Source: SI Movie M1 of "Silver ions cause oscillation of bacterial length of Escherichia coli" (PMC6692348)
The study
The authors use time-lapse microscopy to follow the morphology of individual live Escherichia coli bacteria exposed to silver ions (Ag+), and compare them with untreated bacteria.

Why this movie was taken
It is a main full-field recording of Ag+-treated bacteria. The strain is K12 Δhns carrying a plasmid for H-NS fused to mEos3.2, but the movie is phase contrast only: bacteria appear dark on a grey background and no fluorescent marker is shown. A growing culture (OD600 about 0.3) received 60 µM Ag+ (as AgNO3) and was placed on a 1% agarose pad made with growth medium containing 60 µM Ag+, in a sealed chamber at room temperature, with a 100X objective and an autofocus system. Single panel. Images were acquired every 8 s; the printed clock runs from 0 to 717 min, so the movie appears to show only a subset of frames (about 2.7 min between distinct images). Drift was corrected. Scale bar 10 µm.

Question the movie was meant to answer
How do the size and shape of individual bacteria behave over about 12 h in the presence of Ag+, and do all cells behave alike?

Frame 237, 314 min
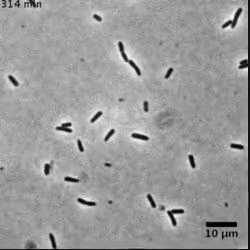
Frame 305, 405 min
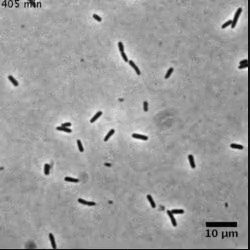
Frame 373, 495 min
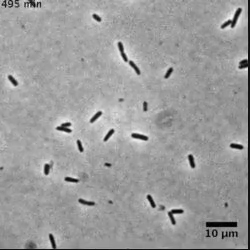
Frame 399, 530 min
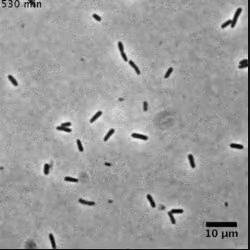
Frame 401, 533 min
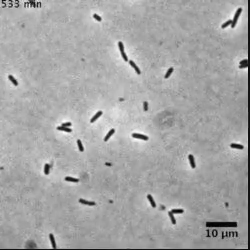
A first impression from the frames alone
Length falls first and phase darkness falls later, by half an hour to more than an hour and a half. Seen: the bent cell shortens from about 240 min and pales from about 345 min; the tilted rod contracts near 668 min and pales only after about 690 min; the rods that contracted near 575 and 596 min stay almost fully dark. Inference: ions and water may escape first, with protein or other large solids following as damage grows. Water loss alone should concentrate and darken the cytoplasm, so later paling implies loss of dry mass unless tilt or focus explains it. The short upright rod pales slightly as it contracts, so the order may not be universal.

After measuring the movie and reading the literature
Silver-treated bacteria sometimes shorten before they pale
In a film of E. coli in silver ions, two of six measured shrinking cells shortened and paled about 20 minutes to 2.5 hours later, two shortened without their dark core paling before the film ended, and two showed no delay; the images cannot show whether water left before protein.

What is missing comes first. Whether water leaves before protein needs calibrated dry mass, a membrane dye or the strain's H-NS fluorescence, and none is in these movies. The only proxy, integrated darkness, falls together with length in all four cells whose interior stays dark. The first reader named that as a refutation. It is weak, because near the black floor integrated darkness mostly reports area, but it counts against.

E. coli in 60 µM silver mostly stop growing, and some contract. I measured length with a threshold tied to each cell's own depth, and divided the main traces by seven stable cells. Two of six cells shorten first and pale later. The bent, constricted doublet starts near 231 min and is 5% shorter by 293; halo and interior are 5% down at 364 and 446 min, both halves together. The tilted rod shortens at 669 and pales at about 695-701 min, though brightness jumps late in the film blur that interval. Two more, slanted and steep, lose 12-15% of length from their plateau without lasting interior paling; the steep rod had first elongated and only returns to its starting length. Two of six, the upright rod and the lower chain cell, show no delay. Four of these six were picked by the first reader, so they are not a population rate.

In M2, another day, two of six isolated cells shorten 13-16% with flat depth, but both start near black and their halos do not give a consistent lag; no later interior paling was shown.

Optics could make much of this. Phase contrast is nearly insensitive for dense bacteria in an illustrative calculation, and in crop M8 the upright rod, which pales by 20-25% in M1, looks unchanged because the display is clipped. Against a purely optical cause, the unclipped M1 halo also lags in the bent and tilted cells, and the upright and slanted rods begin equally dark yet behave differently. Tilt of single cells is untested.

The source paper plots shrinkage and bursting, but in Figs 1-2, the supplement text and the parts of the text read, it does not time paling; Figs 3-5 were not opened. Two-step shrinkage around membrane permeabilisation is known for LL-37. The reasonable reading is a possible silver case of that known kind, seen as length then paling in two of six cells, with its mechanism untested.

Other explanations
1. Non-linear or clipped phase contrast hides early paling or early darkening (about 30%). For: with assumed ring amplitudes 0.3-0.5 the textbook formula puts plausible bacterial phase shifts near the intensity minimum; at 0.39 depth is 0.96 at 0.35 and 0.40 rad and 0.93 at 0.30 (illustrative, uncalibrated). M8 shows clipping: the upright rod loses 20-25% depth in M1 but 1% in the crop. Bent and tilted cells start near black (about 10 grey levels). Against: slanted/upright pair; lag in the M1 halo, though halo is not a linear mass measure either.
2. Mass and volume lost in proportion at constant density, density falling later (about 12%). For: I falls with L. Not separable here.
3. Ordinary length oscillation, as the paper reports, rather than injury, followed by unrelated paling (about 5%); best for the steep rod.
4. Out-of-plane tilt of single cells (about 5%); not tested by focus stack.
5. Global drift, focus or lamp (about 2%): control cells stable.
6. Two adjoining cells failing in turn in the bent doublet (about 1%): both halves pale together.

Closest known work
Nearest opened: PMC5509375 (keyword passages), LL-37 on E. coli: outer-membrane permeabilisation with moderate shrinkage, then cytoplasmic permeabilisation with further shrinkage, there attributed to presumed osmolyte loss; septating cells go earlier. Same: two-step shrinkage, variable timing. Differs: peptide, minutes, fluorescent markers; no delayed paling in the passages read.
PMC6338858 (keyword passages), LL-37: gradual length shrinkage before cytoplasmic permeabilisation at 5 min, attributed to wall stiffening. Same order of events; differs as above.
PMC3418630 (keyword passages): general review.
PMC11774018, PMC6298785: search results only, not opened.
PMC6692348 (source, opened): silver, length only.
Six searches showed no silver paper timing phase darkness against length. Left as new: only that timing under silver, in 2 of 6 cells.

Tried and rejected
Integrated darkness as dry mass (follows area near the dark floor; reported as counter-evidence all the same). M8 as independent support (clipped, same cell as M1 upright rod). Upper chain and early lower-chain length (mask joins neighbours). Width (steps too coarse). Early D rise as proof of water loss (0-6%, within noise). Two-halves and drift/global-focus explanations (tested, not supported). Crowded M2/M12 cells and the small V pair at lower right in M1 were not quantified.

